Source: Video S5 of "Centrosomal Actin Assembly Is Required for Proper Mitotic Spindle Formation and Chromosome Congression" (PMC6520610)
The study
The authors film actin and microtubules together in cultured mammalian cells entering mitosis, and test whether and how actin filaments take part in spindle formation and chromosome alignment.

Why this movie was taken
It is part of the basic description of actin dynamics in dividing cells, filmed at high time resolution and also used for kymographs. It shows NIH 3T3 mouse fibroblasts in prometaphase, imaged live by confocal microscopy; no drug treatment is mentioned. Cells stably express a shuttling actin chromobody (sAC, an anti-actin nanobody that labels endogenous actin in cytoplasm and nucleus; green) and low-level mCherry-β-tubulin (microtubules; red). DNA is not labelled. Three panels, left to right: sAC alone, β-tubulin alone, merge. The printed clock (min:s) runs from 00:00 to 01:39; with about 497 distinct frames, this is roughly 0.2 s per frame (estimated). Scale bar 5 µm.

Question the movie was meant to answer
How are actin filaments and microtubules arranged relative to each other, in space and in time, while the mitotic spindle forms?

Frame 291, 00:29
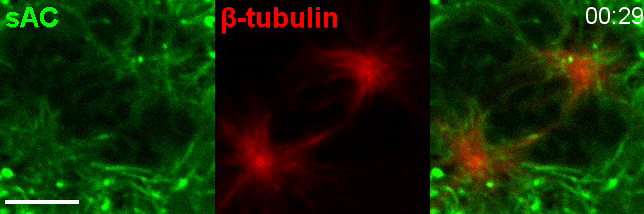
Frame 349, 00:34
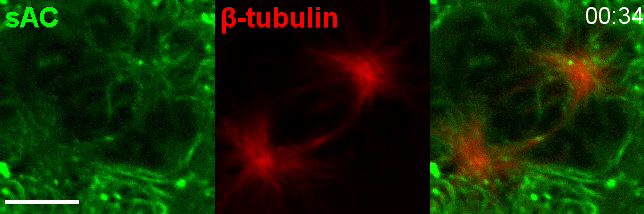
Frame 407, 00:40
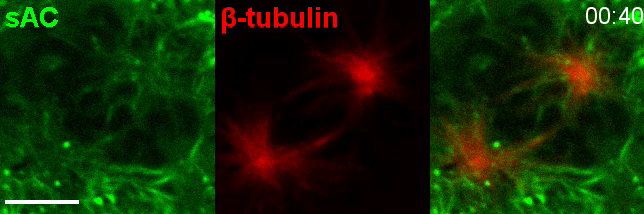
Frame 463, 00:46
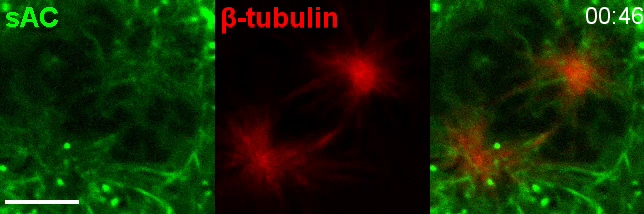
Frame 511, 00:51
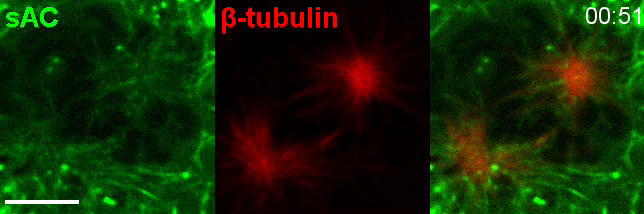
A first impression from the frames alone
One spot on the main microtubule link recruits actin repeatedly. Actin is concentrated near the same stretch in several separate episodes: a bright retained segment (00:25 to about 00:50), a punctum at the pole-side end of the thick β-tubulin stretch (00:56-01:00), and a condensing patch (01:23-01:30) that shrinks to a punctum lasting to 01:39. Repeated return to one place on a bundle that outlasts the actin suggests a site with its own recruiting activity rather than chance overlap. Inference: it could be a kinetochore (the formin mDia3 has been reported at kinetochores in other work), a microtubule-actin crosslinker such as myosin-10, or a vesicle held on the bundle.

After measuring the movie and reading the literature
Actin flashes near, not on, one spindle-fibre site
In one dividing mouse cell, actin brightens three times along one bundle of spindle microtubules, but the first flash is about a micrometre away from the other two on the bundle, and one spot with almost no microtubule signal flashes twice and more strongly, so a special actin-recruiting site is not shown.

Two things could not be tested: whether this repeats in another cell, because no other movie I opened has the length at this frame rate, and what the actin spots are, because no marker identifies them. What follows concerns one bundle in one mouse fibroblast.

Seen: a microtubule bundle runs between the two poles beside dark, chromosome-shaped bodies. Actin brightens on or beside it in three strong episodes: an elongated segment at 25-37 s, a punctum at 57-60 s, and a patch that shrinks to a small spot from 86 s to the end. They peak at 13-22 noise units. They are not cleanly separate: weak signal persists between them, and the tracks of the first two overlap in time at different places. Bleaching and saturation do not explain them.

Using the thick tubulin stretch as a ruler, the first episode lies 0.86 µm to the equator side of its pole-side edge, the second 0.36 µm to the pole side, the third on the edge. So one of three episodes is about a micrometre from the other two, which meets the reader's own refuting condition for a single site on the bundle.

Recurrence is not rare here, but the test depends on the cut-off. At 10 noise units, 47% of 463 points in equally bright cytoplasm have two or more episodes and 21% three or more. At 12 units only 8% reach three, as three of four link sites do, which speaks against my reading. One spot with tubulin barely above background shows two stronger episodes, once with a comet-like tail. This single place shows that such recurrence can occur without a visible bundle; it does not show what happens on the bundle.

Also against me: the second and third episodes agree to about 0.4 µm, and the third stays with the moving edge for about 13 s. A site at that edge remains possible (12%). So does one object moving in and out of focus (15%); endosomes are reported on spindle microtubules.

Inferred, at about 68%: ordinary short-lived actin structures arise in the channel between chromosomes that the bundle also occupies. In Video S4, with DNA labelled, actin is low over chromosomes in all 15 frames. A kinetochore formin has little support.

The paper describes actin along microtubules but not these spots; Figure 2E plots fibres on the other side. It is the nearest work I opened. FAM110A and mitochondrial comets are further off. What is left as new is small: two actin puncta near one bundle shoulder in one cell. DNA, kinetochore and membrane labels with a fast z-stack would decide it.

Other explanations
(a) A recruiting or trapping site at the pole-side end of the thick tubulin stretch, about 12%. For: 2 of 3 episodes at -0.36 and 0 µm from the edge; E3 moves with it; only 8% of points reach >=3 strong episodes. Against: E1 does not fit; E2 is offset; the edge is a fitted half-height in one optical plane, and the tubulin peak jumps near 90-95 s (a check plot).
(b) One object, perhaps a vesicle, leaving and re-entering focus, about 15%. For: signal never falls to noise after 24 s, weak wobbling trace and tracks between E2 and E3, poleward drift; RAB5 endosomes are reported on spindle microtubules. Against: E1 and E2 tracks overlap at different positions; E1 is elongated. Untested: membrane label, z-stack.
(c) Kinetochore with formin, about 3%. For: close to chromosome-shaped dark bodies. Against: position shifts by about 1 µm on the bundle; SMIFH2 did not reduce centrosomal actin in the paper, which is indirect. No kinetochore or DNA label here; mDia3 search found no direct test.
(d) Bleed-through, saturation or bleaching, about 2%: actin and tubulin peaks do not coincide, tubulin stays bright when actin is dim; channel means flat.

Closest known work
Nearest opened: PMC6520610 (source, read in full): same movie, actin along spindle MTs; no recurrent spots described. Left as new: only the description of three actin episodes on one link, two of them near one shoulder, in one cell.
PMC11260166 (opened, passages): FAM110A links spindle actin and kinetochore MTs; chromobody-labelled RPE cells; filaments, and no recurrent puncta in the passages read. PMC11076292 (opened, passages): actin clouds and comet tails on metaphase mitochondria; similar look, but attached to mitochondria and at another stage. PMC6163544 (opened, passages): RAB5 endosomes on spindle MTs; no actin filaments shown in the passages read. PMC4899731 (opened, passages): cyclin A2 foci interact with actin and RhoA in mitosis; in prometaphase mainly peripheral. PMC6545563 (abstract only): centrosomal actin nucleation tunes MT nucleation in mitosis.

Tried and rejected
One fixed bundle site for all episodes: E1 does not match E2/E3. One continuous object: undecided; signal persists weakly, but E1 and E2 tracks overlap at different positions. Bleaching, saturation, repeated frames, channel offset: none large enough. Chance test: the result depends on the cut-off (>=3 episodes in 53, 21 and 8% of similar points at 8, 10 and 12 sd), and the site was chosen after seeing it. Repeat in five other movies: by eye only, not testable. Not run: randomly placed segments on other bundles; DNA, kinetochore, Arp2/3 or membrane co-imaging (no such channel).

